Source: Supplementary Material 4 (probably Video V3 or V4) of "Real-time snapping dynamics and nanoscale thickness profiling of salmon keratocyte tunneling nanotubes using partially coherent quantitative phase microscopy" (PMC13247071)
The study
The authors use label-free quantitative phase microscopy to measure the height and width of tunneling nanotubes (TNTs), long thin membrane connections between cells, in living Atlantic salmon skin keratocytes, and to follow them over time. The cells migrated out of fish scales onto silicon wafers and were cultured at 12 °C.

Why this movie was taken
It is one of the recordings used to track TNTs between migrating cells. No treatment or dye is described. It is a single panel; colour shows optical phase delay in radians (bar 0 to 6, dark blue low, dark red high), which depends on thickness and refractive index. Each phase map is rebuilt from five phase-shifted interferograms (60×/1.2 NA water objective, 532 nm). Background is not subtracted, and sudden colour jumps in thick cell regions can be phase-wrapping artefacts. No structures are labelled in the frames. The printed clock runs from 00:00 to 08:30, apparently min:s; the paper states a 600 ms interval for these movies. Scale bar 20 µm.

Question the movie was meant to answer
How do the thin connections between keratocytes, and the cells they join, behave over the recording?

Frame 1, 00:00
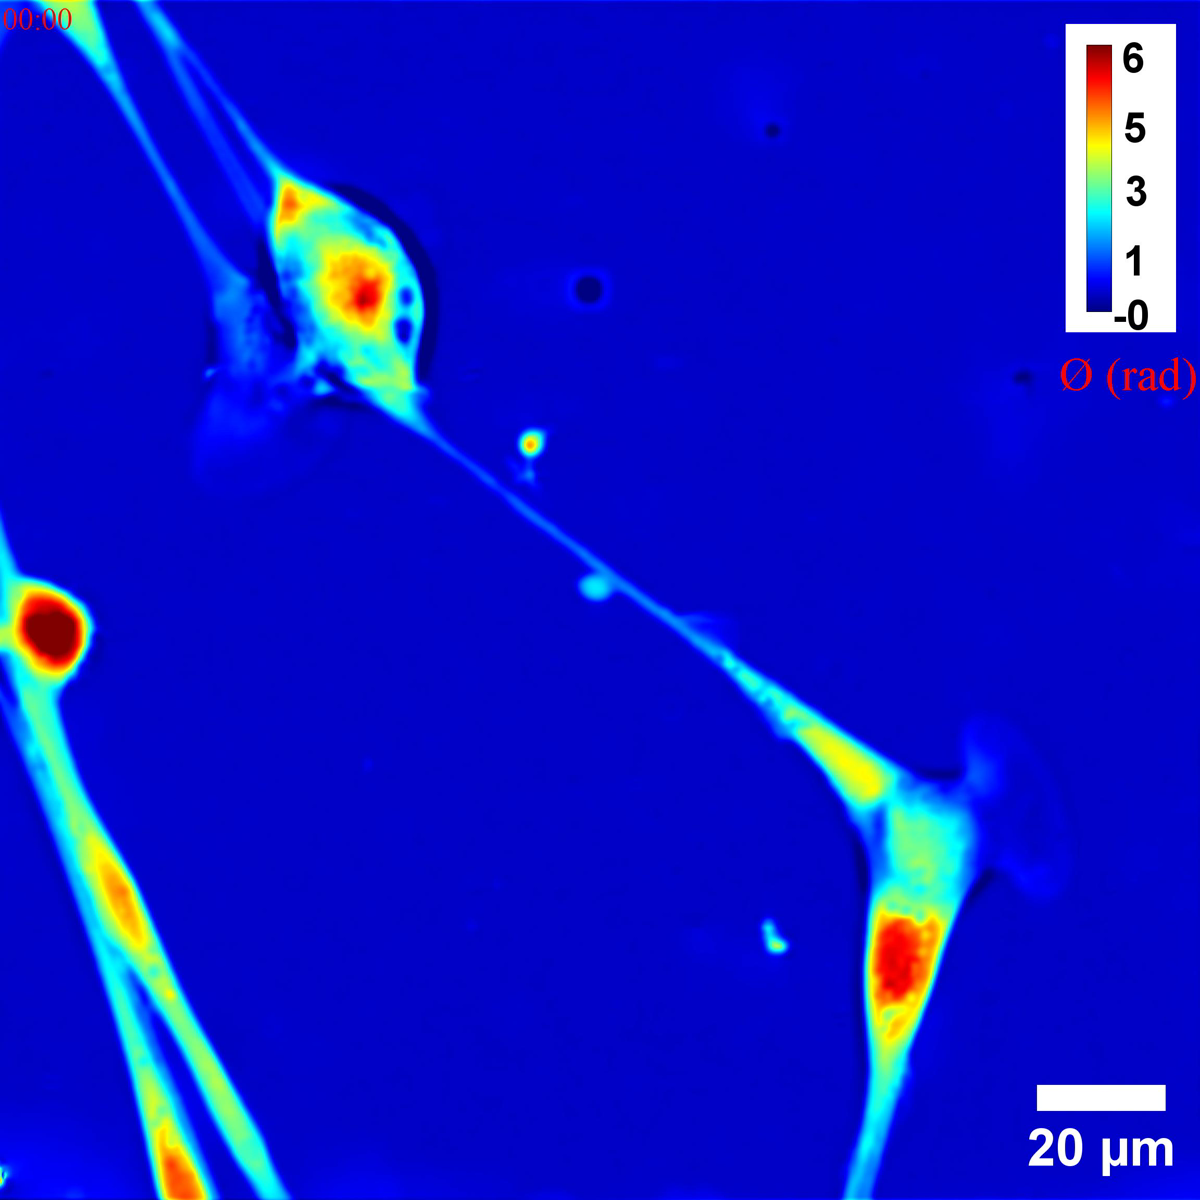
Salmon skin keratocytes that have crawled out of a scale are stretched across the wafer, and two of them are joined by a thin bridge, the candidate tunneling nanotube. In fish keratocytes generally, actin polymerisation pushes a flat lamellipodium forward while myosin contraction pulls in the body and rear. TNTs are typically actin-supported membrane tubes, left behind as touching cells separate or built from outgrowing protrusions, and some carry cargo. The recording asks whether such a link holds, thins or shifts as its cells move; phase alone cannot show whether its ends are open.

At the start the bridge is intact and nearly straight over roughly 50–60 µm, which suggests tension. It leaves a tapered corner of the upper cell and widens into a thick arm of the lower cell, so part of the connection is ordinary cell process. A small bulge beside it could be membrane, cargo or attached debris. The lower cell spreads a very thin fan on its far side, probably a lamellipodium, and a similar sheet lies beside the upper cell, at the end of a neighbouring process. Both bodies are thick around a probable nucleus; two low-phase spots in the upper cell may be vacuoles. Other cells form long spindles, with one rounded, thick cell among them.

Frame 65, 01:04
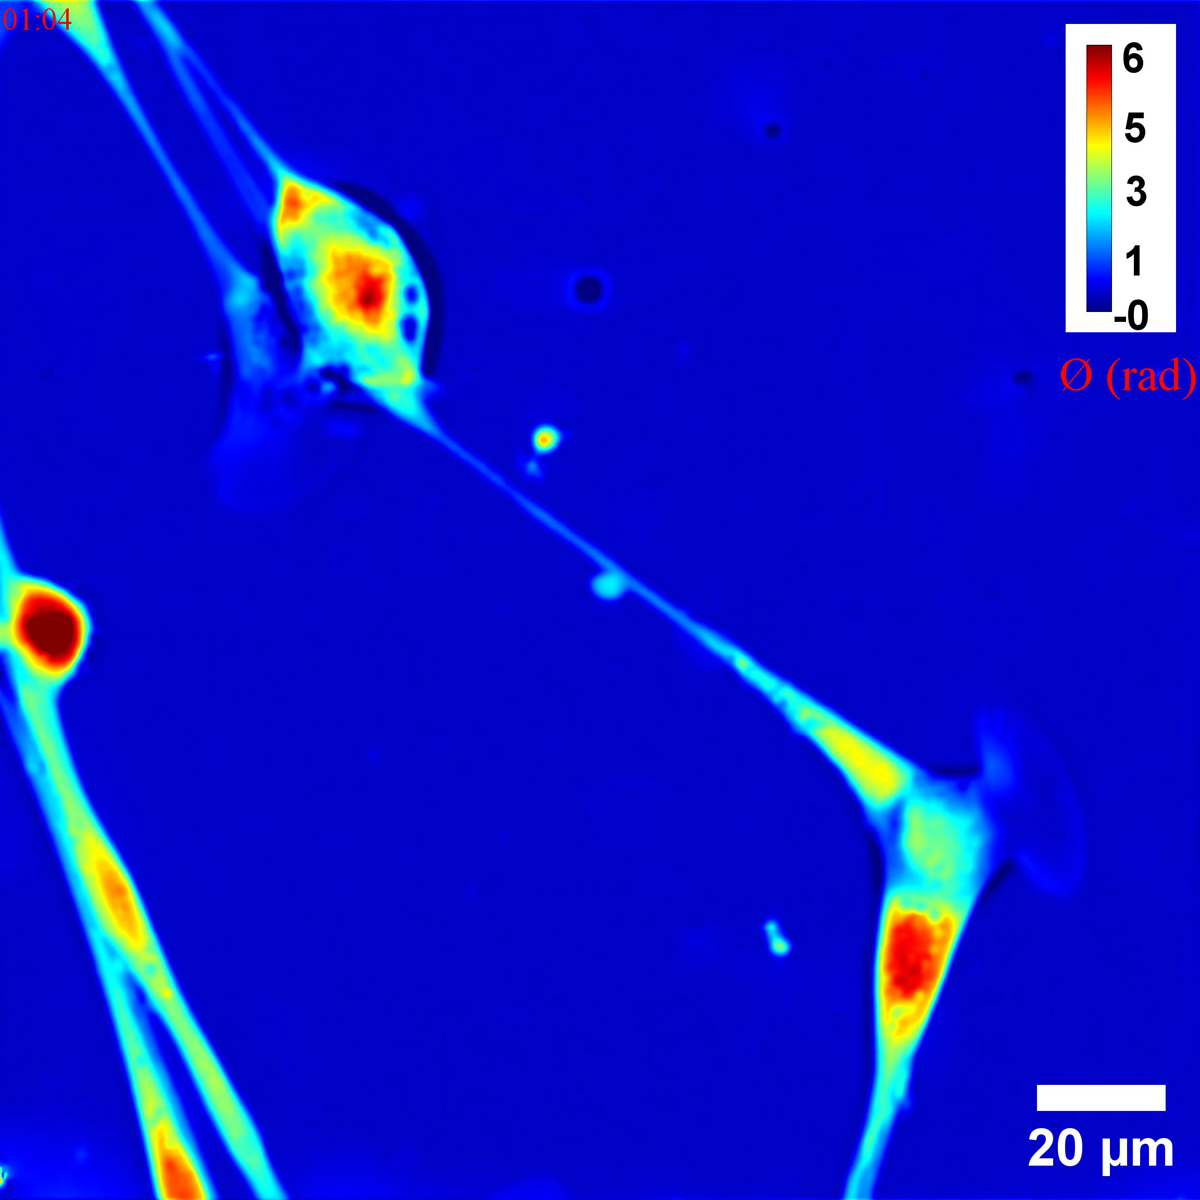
The lower cell is crawling away from its partner and towing the bridge, which holds. Its fan edge, body and thick arm move the same way by about 2–3 µm in a minute, while the spindle cells barely move, so stage drift cannot explain it. This strengthens the lamellipodium reading: actin assembly probably pushes the fan while adhesion and myosin contraction bring the body along. The trailing tail is nearly still where it leaves view.

The upper cell shifts less, about 1 µm, so the pair separates slightly. The bridge stays straight and slides sideways as well as lengthwise, as expected of a taut cable mostly free of the substrate. The bulge travels with it, suggesting attachment rather than cargo transport; the nearby bright particle follows too, perhaps tethered. A small membrane fin near the lower arm has flattened away, perhaps drawn in by tension. Beside the upper cell, the neighbouring thin sheet draws in its outer flank by nearly 3 µm, leaving a short fibre, probably a retraction fibre. Its front meanwhile creeps forward by about 2 µm, so the sheet is shifting rather than withdrawing.

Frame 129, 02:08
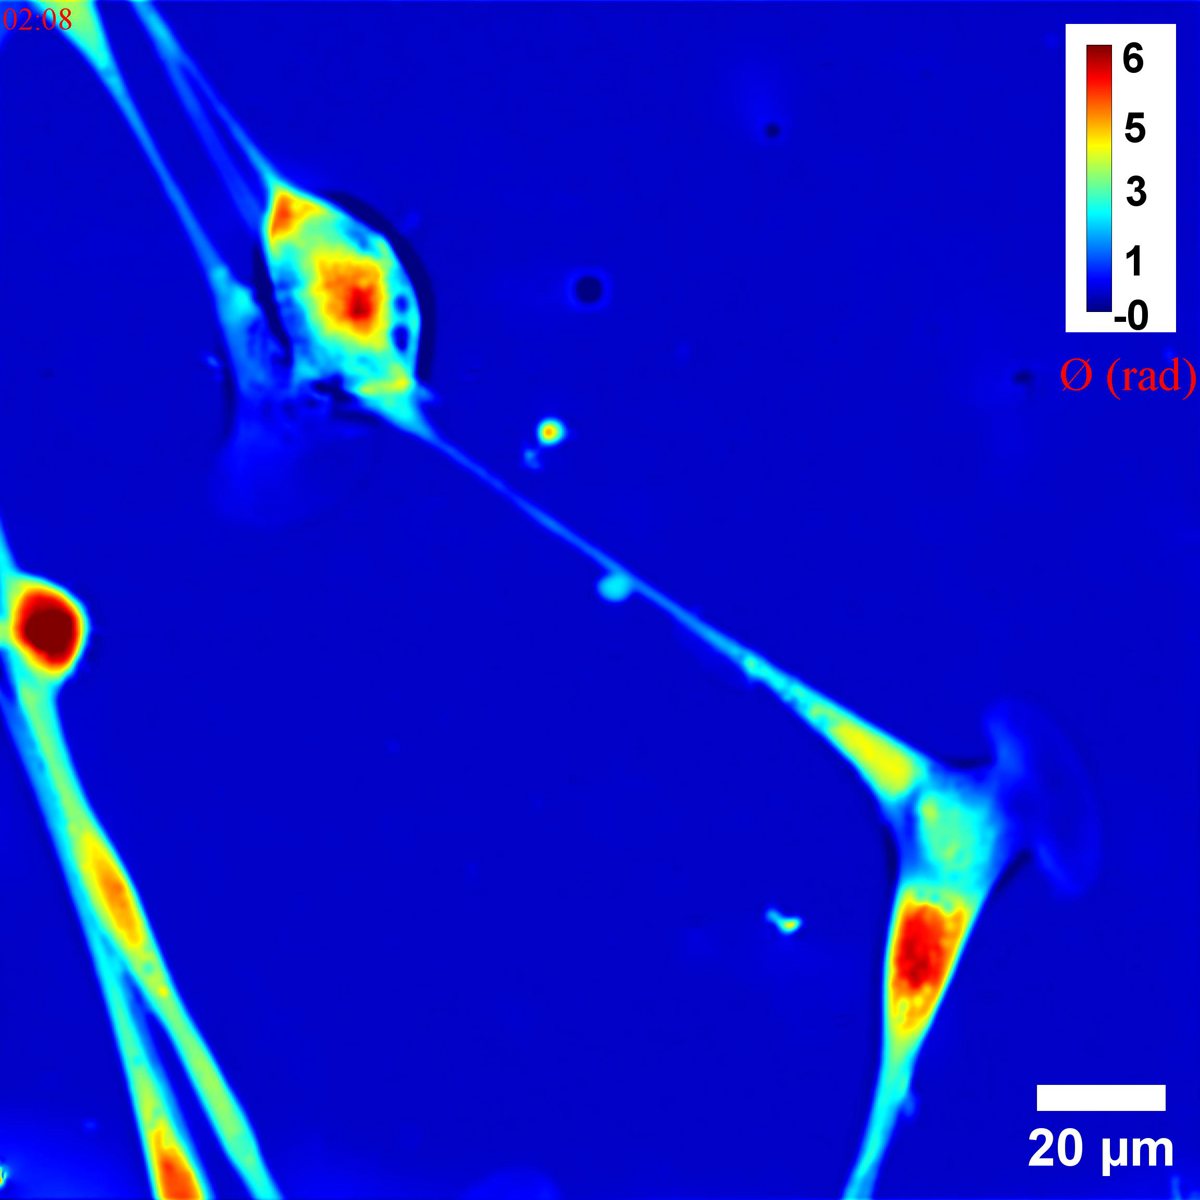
Both cells now move, sideways in opposite directions, so the bridge swings by about 3° and stays continuous and straight. The lower cell's fan edge, arm and nucleus-containing body advance another 2 µm or so. The upper cell, slower before, shifts about 2 µm the opposite way, toward the neighbouring thin sheet. Although much of this motion is across the bridge, the stretch between the bulge and the upper cell still lengthens by 2–3 µm. Steady pivoting without sagging while the strand lengthens fits a tensioned link held at its ends; the bulge, shifting about 1 µm toward the lower cell, is still explained by towing rather than transport.

The sheet beside the upper cell extends its free edge by another 2 µm or so in that cell's direction of travel. Actin-driven protrusion is likely, and the sheet may belong to, or be coupled to, the upper cell. The small fibre stays put, as an anchored retraction fibre would.

The nearby particle moves opposite to the adjacent bridge, as does loose debris elsewhere, weakening my earlier tether suggestion.

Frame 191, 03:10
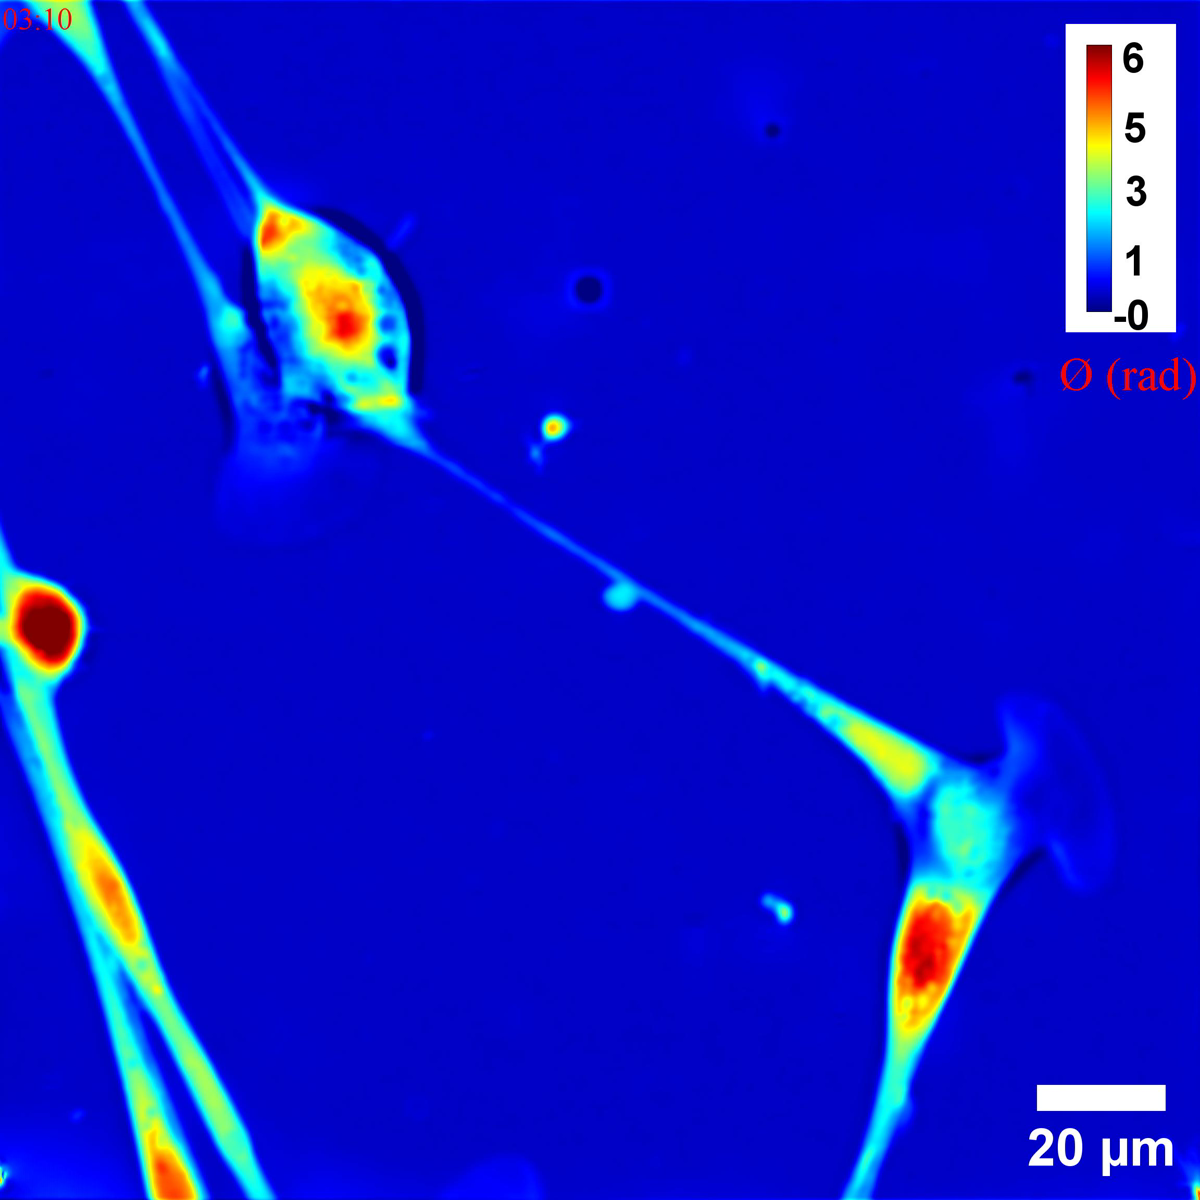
The two joined cells keep pulling past each other, and the bridge gives way by pivoting and stretching, not breaking. It swings another 3° or so, stays straight, and lengthens by about 1.5 µm between the bulge and the upper cell, so it remains taut. The upper cell has become the faster mover: its thick centre, low-phase spots and bridge-bearing corner shift together by about 3 µm.

Its trailing flank now leaves a short fibre on the wafer, probably a retraction fibre still held by adhesions. Ahead of it, the thin sheet advances by a similar distance and the neighbouring process shifts too, strengthening the idea that they are coupled. The sheet's small side fibre now moves about 2 µm, so my earlier reading of it as firmly anchored was too strong.

The lower cell's fan and arm advance about 2–2.5 µm, but its thick, probably nuclear region only about 1 µm. Protrusion therefore probably leads while the rear lags. The bulge's 1–1.5 µm shift still needs no active transport.

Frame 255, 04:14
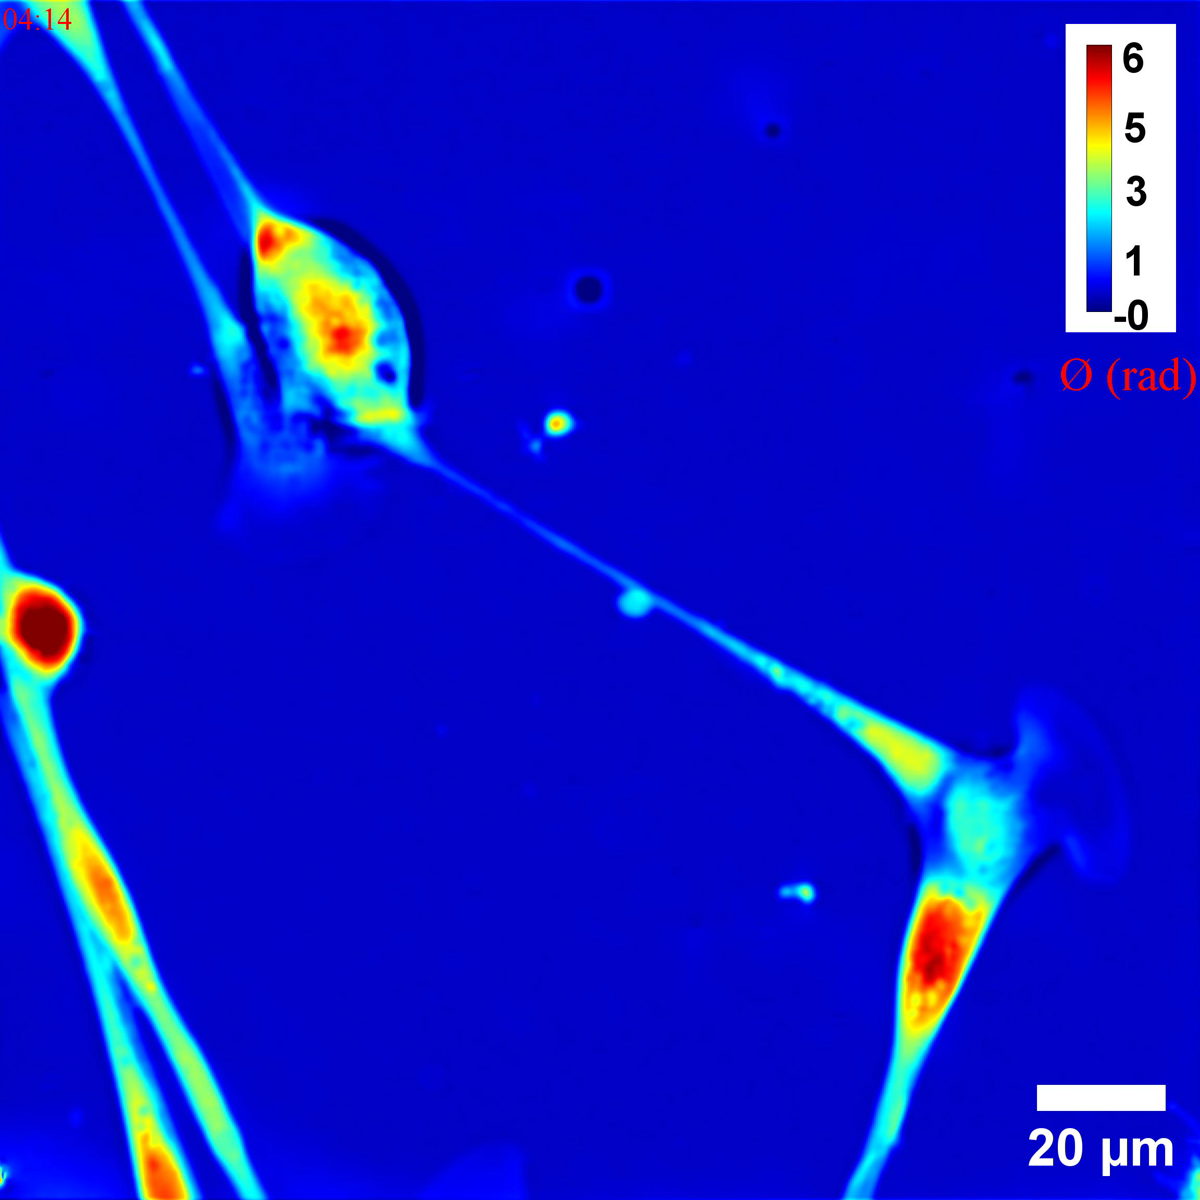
The pair keeps crawling past each other, and the bridge swings another 2° or so while staying straight. Its stretch between the bulge and the upper cell lengthens by a further 1–2 µm, so the link is yielding slowly as well as pivoting. The bulge moves about 2.5 µm toward the lower cell, its largest step yet, but the nearby arm moves 2.5 µm the same way, so towing still suffices.

The lower cell's thick, probably nuclear region advances only about 1.5 µm, faster than before but still behind the fan edge, which gains nearly 3 µm. The cell is therefore lengthening between its front and a body that follows more slowly, as expected if rear adhesions or the stretched tail hold it back, though no force is measured.

The upper cell shifts 2–2.5 µm. The short fibre behind its flank shortens, then disappears, probably because its adhesion released or the fibre was reabsorbed. Ahead, the neighbouring sheet advances its thicker base while one flank draws in to a corner, suggesting cytoplasm following protrusion. One of the upper cell's two low-phase spots gradually fades; a vacuole may be shrinking, or thicker cytoplasm may be masking it.

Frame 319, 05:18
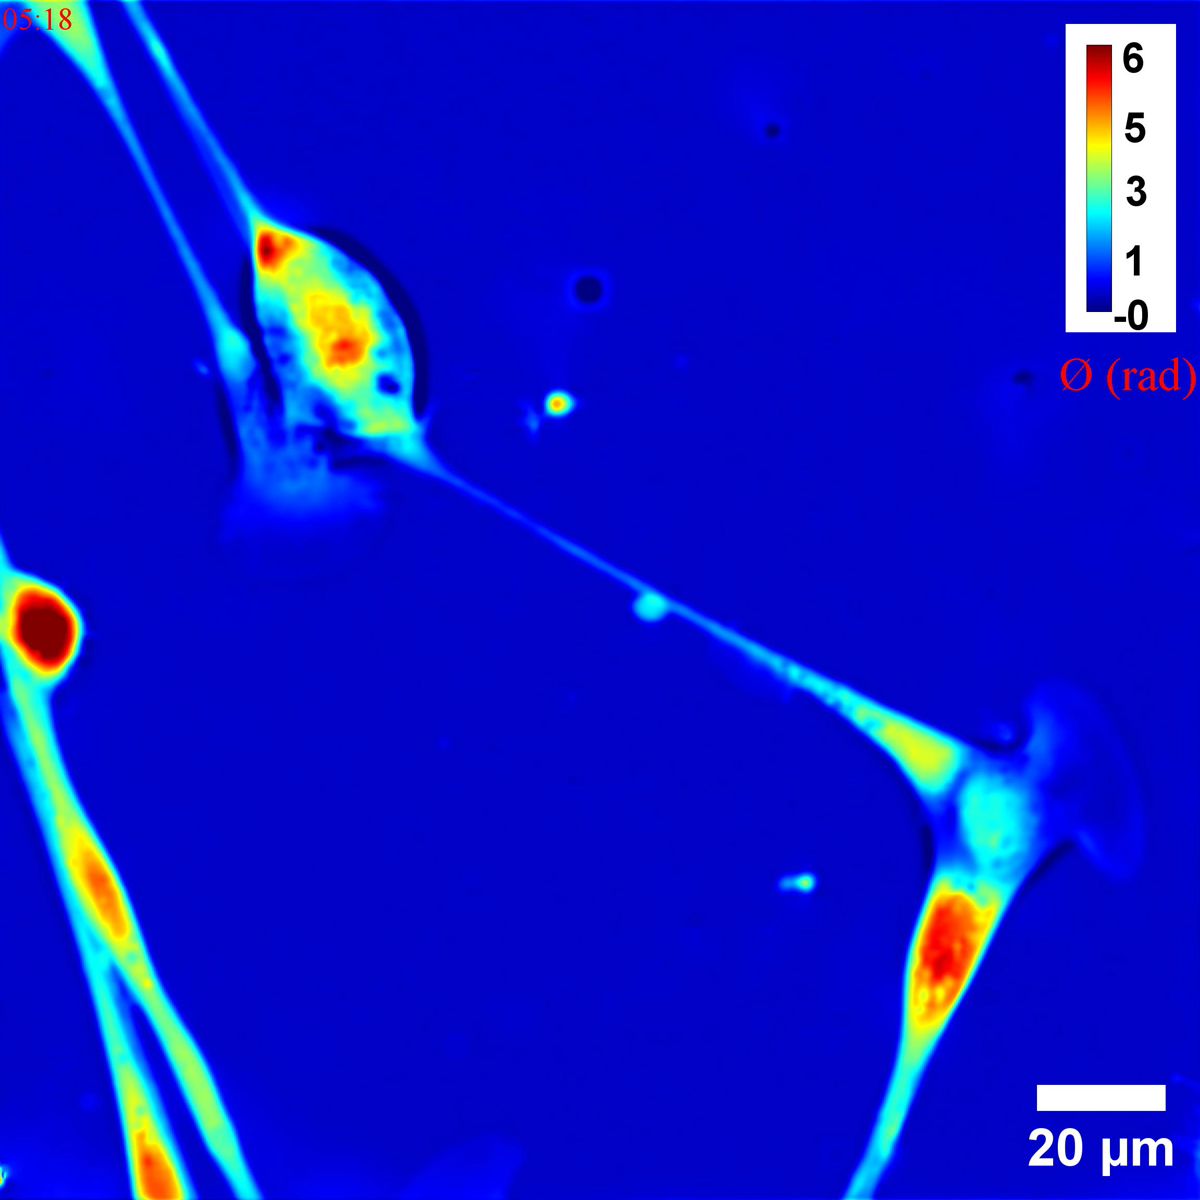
The lower cell keeps leading from its fan while its body trails. The fan edge advances 2–3 µm and the arm nearly 3 µm, but the thick, probably nuclear region advances only about 1.5 µm, much as in the previous minute. A steady lag of this kind fits a protruding front pulling against a body and tail that are still held.

The upper cell slides about 2 µm the other way, and the bridge swings another 2° or so, lengthening by about 1 µm while staying straight. The bulge moves about 2.5 µm with the arm, still consistent with towing. The upper cell's bridge-bearing corner loses phase, so it has probably flattened or passed cytoplasm back to the body; this does not show transfer into the bridge.

A faint membrane fin reappears along the lower arm, and a small bump forms between arm and fan. Local actin protrusion is plausible, so the arm's surface is remodelling as well as being pulled. The sheet beside the upper cell thickens and broadens behind its front, supporting cytoplasmic filling.

